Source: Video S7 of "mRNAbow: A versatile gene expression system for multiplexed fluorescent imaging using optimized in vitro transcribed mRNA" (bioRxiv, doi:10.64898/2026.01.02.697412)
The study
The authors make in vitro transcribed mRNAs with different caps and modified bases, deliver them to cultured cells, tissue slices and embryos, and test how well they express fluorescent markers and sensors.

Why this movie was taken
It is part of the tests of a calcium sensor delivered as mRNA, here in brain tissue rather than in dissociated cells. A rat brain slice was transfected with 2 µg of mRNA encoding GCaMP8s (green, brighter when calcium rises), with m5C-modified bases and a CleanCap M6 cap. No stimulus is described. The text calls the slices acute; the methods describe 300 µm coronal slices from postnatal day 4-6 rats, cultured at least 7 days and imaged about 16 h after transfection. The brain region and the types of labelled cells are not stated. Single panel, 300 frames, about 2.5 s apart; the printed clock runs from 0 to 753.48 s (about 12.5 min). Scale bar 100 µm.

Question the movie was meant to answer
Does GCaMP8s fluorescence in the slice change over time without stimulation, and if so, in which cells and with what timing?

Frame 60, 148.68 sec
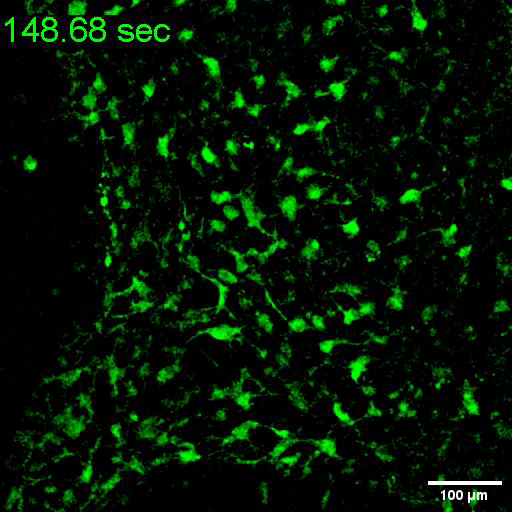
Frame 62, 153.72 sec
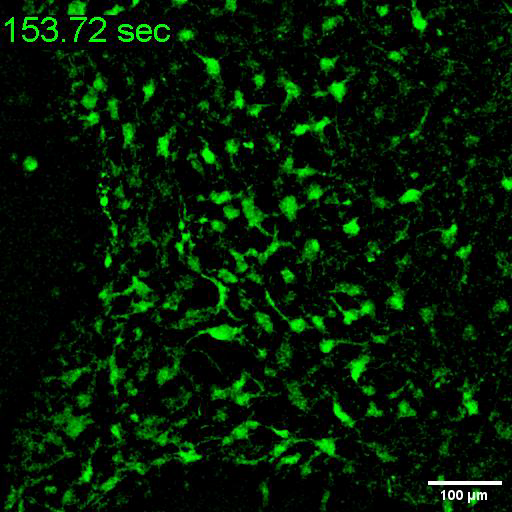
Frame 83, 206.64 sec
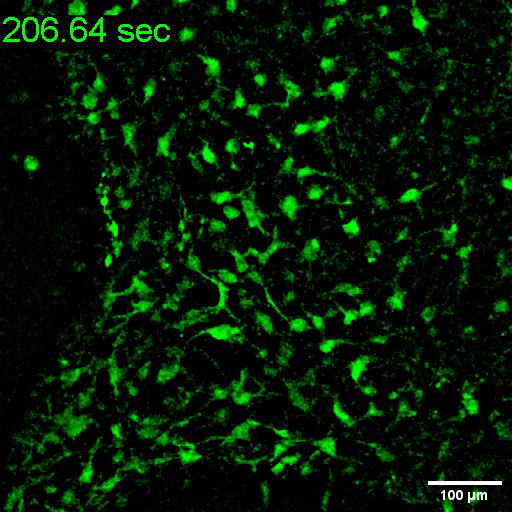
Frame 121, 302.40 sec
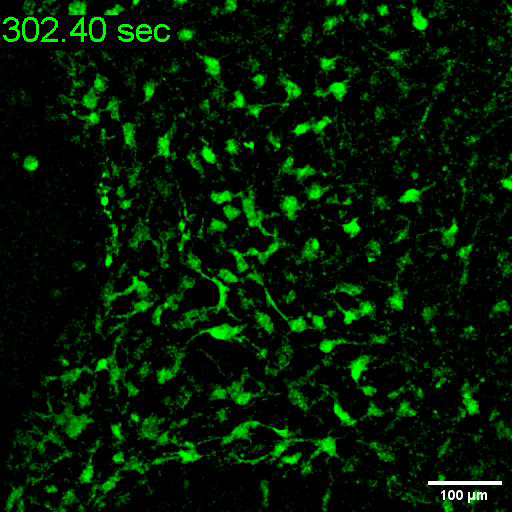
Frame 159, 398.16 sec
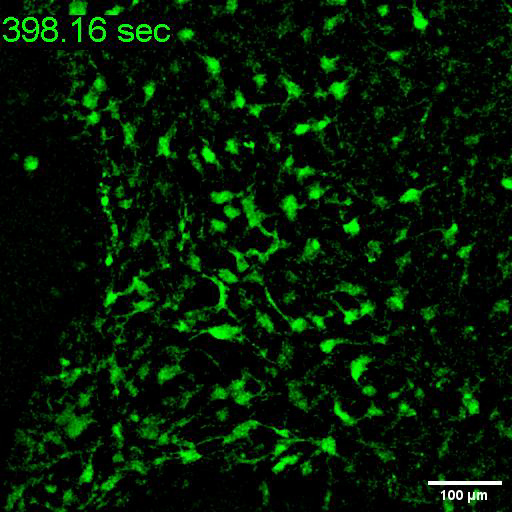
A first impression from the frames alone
One process tip acts as a persistent calcium hot spot with variable coupling to its soma. The notes count more than 40 flashes at this tip, some about 10 s or less apart. The soma joins only rarely (572 s, 685 s, 690-696 s). The tip is seen bright in sheet frames 112, 188 and 197, and soma plus process are bright together at 685 s (frame 273). Inference: a fixed microdomain with its own channel or store cluster, for example near a mitochondrion, a synapse or a mechanosensitive contact, which only sometimes recruits the soma. Such a site would allow a test of whether clustered tip events predict a soma rise, which the notes did not test.

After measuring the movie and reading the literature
A cell's process tip flashes without its soma
In one unstimulated rat brain slice, one patch on a process that looks attached to a cell brightened about 47 times in 12.6 minutes, and in 44 of those 47 the upper cell body did not peak within one frame; local flashes of this kind are already known in glial cells.

Three tests are missing and come first: a cell marker, drugs or calcium-free medium, and fast or 3D imaging. Everything below concerns one site on one apparent cell in one movie.

The most active spot in the field is a patch on the upper process of an upright cell, about 46 µm from the soma centre. It brightens 47 times by at least 50 grey levels in 12.6 minutes, typically 10 s apart; stricter or looser thresholds give 18 to 61. The place is fixed to about one pixel. Noise does not explain it: 0.012% of equally bright pixels match the count, and there are 45 large rises above the median but no equal dip below it. Activity starts at frame 3, not 59.

The soma needs correction. Its centre never flashes. The upper soma and stalk flash eight times, five of which (frames 22, 54, 140, 148, 264) are missing from the reader's list. Of 47 tip events, 44 have no upper-soma peak within one frame; the 3 that do are what chance gives (3.7). On average a tip event is followed by no rise in the soma. So the tip fires alone, and nothing shows it recruiting the soma.

That is not proof of independence. Starting from the eight soma rises, the test would miss all but very strong coupling. Lagged excesses also exist: the upper soma is raised two frames before tip events and the lower process two frames after. They are nominally significant but reach only p = 0.086 (0.20 from onsets) and 0.065 once lags are corrected. A slow outward relay stays a hint.

The tip is extreme in rate rather than kind. Lower process, left process and upper soma flash locally too, and all six pairings coincide no more than chance. In the field, none of 155 pairs of active sites 10-40 pixels apart correlates above 0.3.

I infer glial microdomain activity, about 60%. The main rival, about 20%, is that the tip belongs to another cell: the process dims but does not break between tip and stalk. A neuron is not excluded.

The source paper reports only 'spontaneous calcium transients' as 'neural activity'; Figs 4 and 5 and Supplementary Figs 2-4 do not plot slice calcium. Repeated process-site transients with a quiet cell body are published for rat oligodendrocytes, OPCs and astrocytes. What remains is another instance of a known kind. Useful next: stain the cell, image at 10 Hz or faster, and add TTX and calcium-free medium.

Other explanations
1. The tip is another cell's process or an overlap; about 20%. For: 44 of 47 events without the upper soma; median signal falls to about 55 at y 346-349 between tip (120) and stalk (119-158); sharp seed-map border. Against: the ridge is unbroken, flanks near 0. Joint brightness at frames 273 and 276 is within chance, so it is no evidence of one cell. Not excluded; this is the reader's own refutation criterion.
2. Neuronal dendrite or terminal; about 12%. For: the paper calls the signal neural activity. Against: no soma response, no synchrony. No marker.
3. Damaged or overloaded process near the tissue edge; about 6%. For: 78% of active sites lie at x below 256, the side with the dark border. Against: repeated full recovery, 0 large dips below the median.
4. Noise, clipping, motion or focus; under 2%.
5. A fast signal missed by 2.5 s sampling could link compartments; it is not scored separately because it can coexist with any of the above. The lag-2 excesses leave this open.

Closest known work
Nearest: PMC7438061 (opened), cultured rat oligodendrocytes: repeated local transients at discrete process sites, not in the cell body. Same: rat, repeated site, quiet soma. Differs: culture, identified cells, and almost none in bipolar OPCs.
PMC10709653 (opened), mouse OPCs in vivo: domains that act independently, occasionally together; rare somatic transients. Differs: 4.6 µm2 domains and 1.22 events/min per domain during locomotion, against about 84 µm2 and 3.7/min here.
PMC8216559 (opened), astrocyte review: microdomain events about 50-100 times more frequent than somatic; here 47 against 8 or 0.
PMC4632942 (opened), mouse astrocytes in vivo: fixed spontaneous hotspots, but denser in somata and endfeet than in processes.
PMC11089000 (opened), mouse hippocampal astrocytes: conditional propagation from processes to soma, with some events fading before it; the reader's idea, not detected here.
PMC10791787 (abstract only), microglia: process transients about 5 times more frequent than somatic.
Left as new: only the instance, in an mRNA-transfected rat slice; no new principle.

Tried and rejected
Noise-scaled threshold survey: hundreds of false sites in dim, clipped pixels; replaced by an absolute threshold. Median + 4 MAD under-counted the tip. Lag +2 from soma to tip: p = 0.014 uncorrected, not significant corrected. Tip-to-lower lag, followed up: corrected p = 0.065. My first wording, 'uncoupled', was too strong given the power test and is withdrawn; so is the suggestion that slice-wide mRNA delivery largely reports glia, which one cell cannot show.

